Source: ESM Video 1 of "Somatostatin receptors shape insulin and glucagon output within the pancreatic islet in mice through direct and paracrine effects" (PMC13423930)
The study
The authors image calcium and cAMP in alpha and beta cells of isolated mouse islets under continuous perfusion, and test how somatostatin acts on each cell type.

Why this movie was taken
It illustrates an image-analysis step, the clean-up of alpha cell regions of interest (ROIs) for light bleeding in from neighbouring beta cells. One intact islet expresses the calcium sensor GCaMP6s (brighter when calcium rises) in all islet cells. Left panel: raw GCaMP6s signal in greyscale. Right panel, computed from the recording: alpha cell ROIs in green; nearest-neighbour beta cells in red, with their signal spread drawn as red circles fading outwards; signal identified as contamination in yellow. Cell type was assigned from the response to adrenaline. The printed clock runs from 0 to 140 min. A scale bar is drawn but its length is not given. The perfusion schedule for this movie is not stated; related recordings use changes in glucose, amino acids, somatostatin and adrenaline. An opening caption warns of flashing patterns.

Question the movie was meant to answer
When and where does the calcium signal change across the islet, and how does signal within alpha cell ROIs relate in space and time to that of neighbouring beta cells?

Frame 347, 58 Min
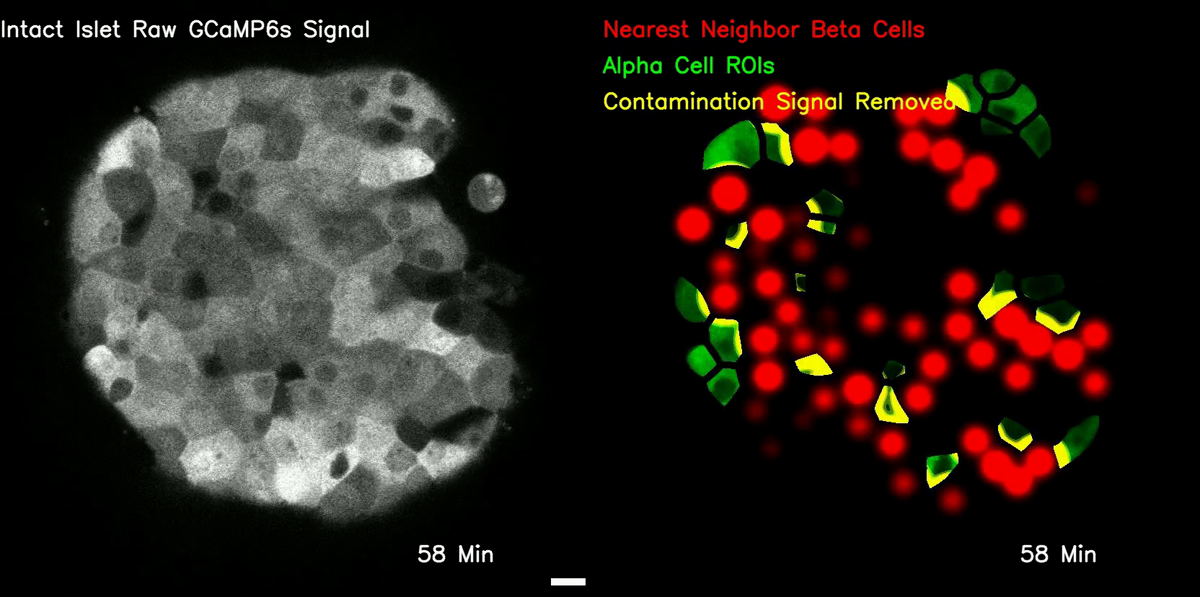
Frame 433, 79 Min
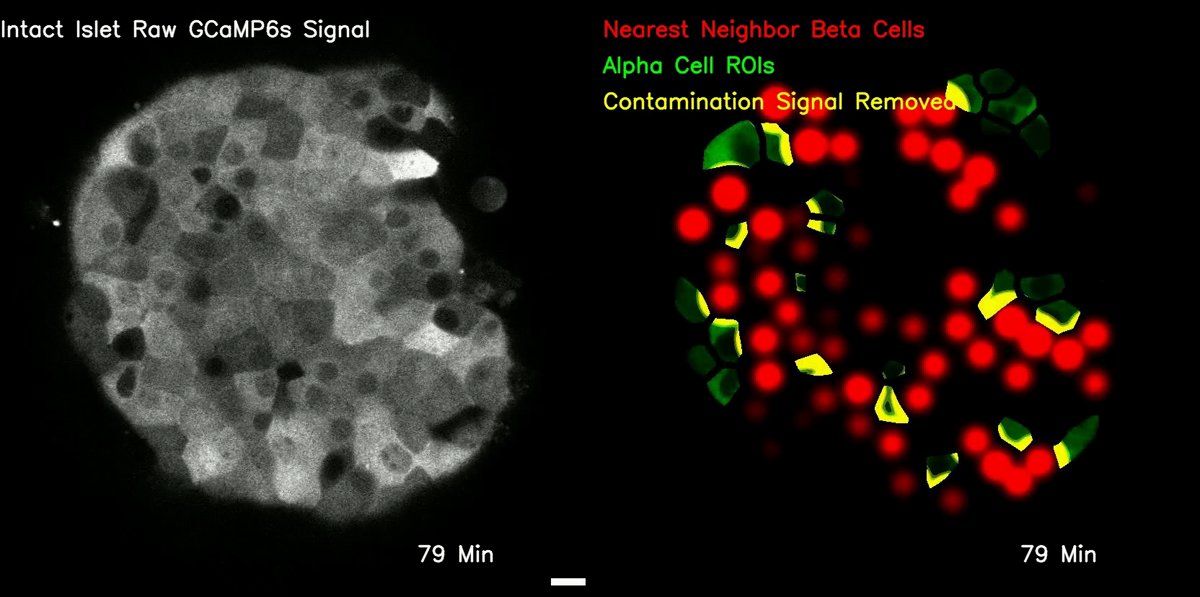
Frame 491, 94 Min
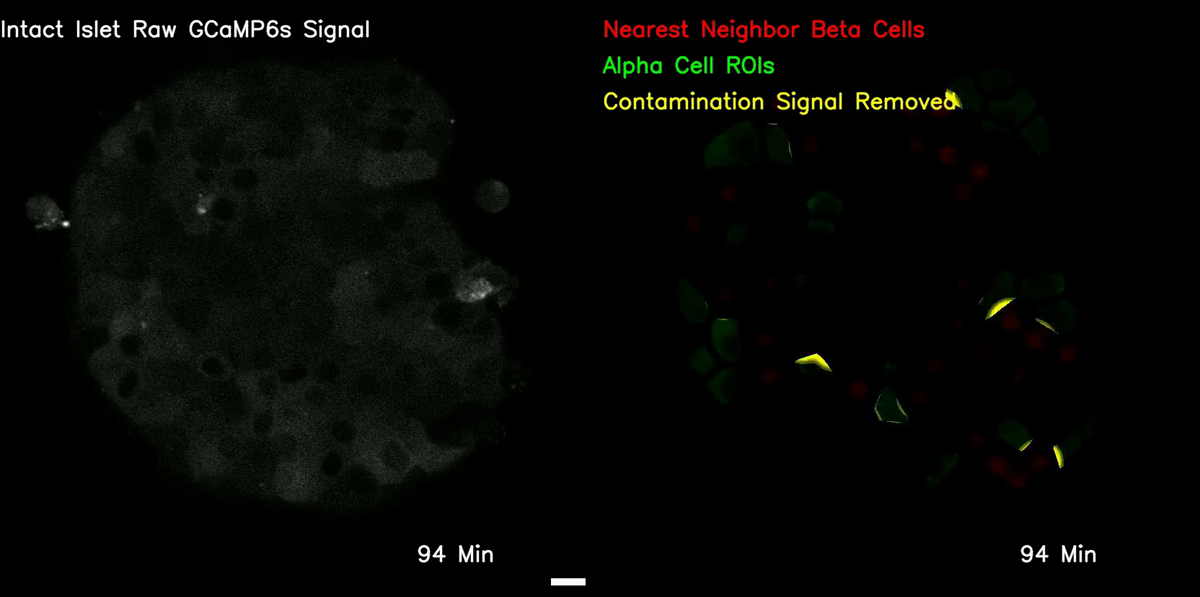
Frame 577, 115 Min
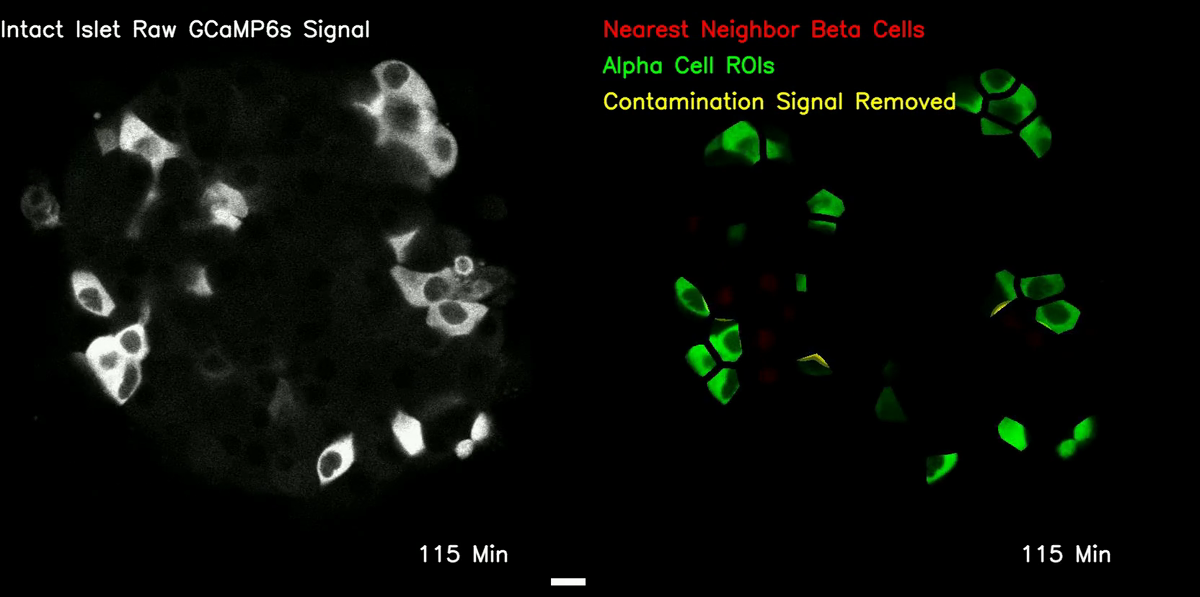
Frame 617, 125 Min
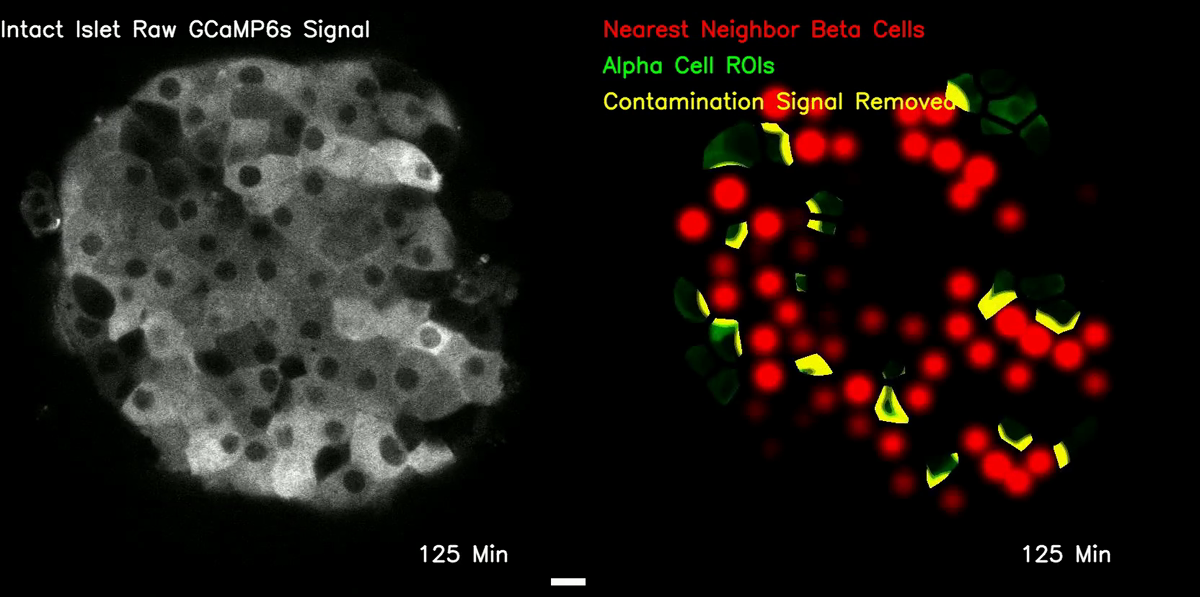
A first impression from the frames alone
Two 'alpha' cells respond strongly to amino acids and KCl but hardly to adrenaline, so they may be another endocrine type. Seen: both cells stay dark during the glucose-driven beta pulses and outshine their surroundings at 43 min. The oval cell rings its nucleus alone at 82 and 91 min amid steady beta cells. Both are very bright in KCl (132-133 min), so they carry ample sensor. In adrenaline (115, 120 min), when undisputed alpha cells are saturated, the oval cell is only a faint ring and the triangle only a dim patch. Established: cell type here was assigned from the adrenaline response. Schedule from the labelled recording of this islet. Inference: this profile (silent in glucose, amino acid-driven, nearly adrenaline-insensitive) fits a delta cell, a PP/gamma cell or an alpha subset with few adrenergic receptors. The correction may then be erasing the calcium of a distinct non-beta cell rather than merely over-correcting an ordinary alpha cell. My earlier notes treated the oval cell as a plain alpha cell. The 115 min plane may cut less of these cells, but the oval outline is still visible there.

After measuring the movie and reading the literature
One islet "alpha" cell nearly ignores adrenaline
In one mouse islet, 1 of 2 suspect cells reacts strongly to amino acids and potassium but barely to adrenaline, although it is labelled as an adrenaline-responsive alpha cell; the other suspect does answer adrenaline, in brief bursts between the still frames that were read.

Untested first: there is no staining of this cell, no z-stack and no unclipped data, so its type cannot be settled. What follows concerns two cells in one islet.

The claim was that both respond to amino acids and KCl but hardly to adrenaline. It holds for 1 of 2. The triangle lights as the alpha cells switch on (565-569), fades by 577 and fires again at 585, 593 and 599-603. Its maximum is 0.76 of KCl; the stills fell between bursts. Accepted alpha ROI 53 is bursty too.

The oval reaches only 0.07 of its KCl peak in adrenaline, lowest by maximum of 24 ROI components; 20 of the other 23 reach 0.60 or more. By median, ROI 53 is lower. The nucleus stays in view and wider search windows find no brighter cell, but the rim is blurrier than in KCl, so focus may contribute. The faint response is sustained: ROI mean 13 to 25, then 12.

The paper assigns identity by t test against the preceding 5 min, with no amplitude criterion found. The oval passes my imitation, but the triangle and ROI 53 fail it, so I cannot say how the authors' filter admitted it.

Identity is inferred. Amino-acid onset, a fall during somatostatin and later bursts resemble alpha ROIs, though the median does not recover after washout. I favour a weakly responding alpha cell (45%); delta or gamma/PP is possible (35%). The elongated soma and nearby process suggest delta, but the process lights without the soma. Delta cells are glucose-activated; the oval is usually dimmer than its surroundings in glucose yet rises with them to 134, so glucose silence is not proven.

In amino acids and KCl, red/green in the oval is 0.89-0.99 against 0.04-0.08 in 2 comparison ROIs, while its ring exceeds background by 57-171 units in KCl. Locally generated signal is thus flagged as bleed-through in this cell. How much was subtracted is not shown; the mean contamination trace in ESM Fig. 1a is well below the raw signal.

The full profile was proven in 0 of 2 independent movies. Nine of 31 amino-acid objects in a second islet lacked adrenaline responses, with drift unresolved and no glucose silence in the large ones; at most 1 of 169 dissociated cells qualified.

ESM Fig. 1 draws both ROIs but plots neither. This is a caution about one ROI, not a new cell type.

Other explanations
Delta cell (about 20%): for, elongated soma and a thin curved process alongside that lights at 131, 167, 595-607 and 643. Against, the process lights without the soma at 643; delta cells are reported to be glucose-activated (PMC6697679), but this objection is weak because glucose silence of the soma is not proven; adrenaline gives a small rise.
Gamma/PP cell (about 15%): for, arginine is cited as a PP secretagogue (PMC9385059); nothing here is specific to it.
Optical section reduced during adrenaline (about 15%): for, blurrier rim in adrenaline than KCl; against, nucleus seen throughout and no brighter cell within 32 px. No z-stack exists to settle it.
Scatter from saturated alpha cells (about 4%): against, ring with a darker nucleus and local background of only 12.
Beta cell (about 1%): against, outshines beta neighbours in AA and KCl and is dimmer than them in glucose.
Sampling between bursts: true for the triangle; unlikely for the oval, flat in all adrenaline frames decoded, though only alternate frames were available.

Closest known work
Nearest opened: PMC13423930, the source: same islet and adrenaline rule, ROIs drawn. What is left is the measured weak response of 1 cell and its heavy flagging.
PMC6697679 (opened): delta cells elongated, with filopodia-like extensions and glucose-activated calcium; similar shape, process ownership unproven here.
PMC9385059 (opened): mouse gamma-cell calcium, cites arginine as PP stimulus; no adrenaline passage returned by the search.
PMC3471958, PMC5016554, PMC5026721 (not opened; abstracts only): alpha cells marked by fluorescent protein; purified alpha/beta/delta transcriptomes; vectors made because islet types are hard to tell apart live.
The literature search was limited; absence of a closer paper is not evidence of novelty.

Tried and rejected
Triangle as a second adrenaline-poor cell: rejected. Lateral drift for the oval: rejected up to 32 px. Process as proof of a delta cell: rejected. Imitating the paper's t test: the oval passes (p=5e-17), but the triangle (p=0.17) and clear alpha ROI 53 (p=0.13) fail it because they burst, so my version is not the authors' classifier; frames are also autocorrelated, so p is overstated. Less-clipped values from ESM Video 2: registration poor (0.74) and also clipped. ROIs 46, 49, 58 (0.20-0.42): not interpreted; 49 and 58 have low KCl peaks (137, 90), and 46 is in the authors' excluded Z-drift pair by position. My first version said the correction 'erases' the signal; withdrawn, since only flagging was measured.

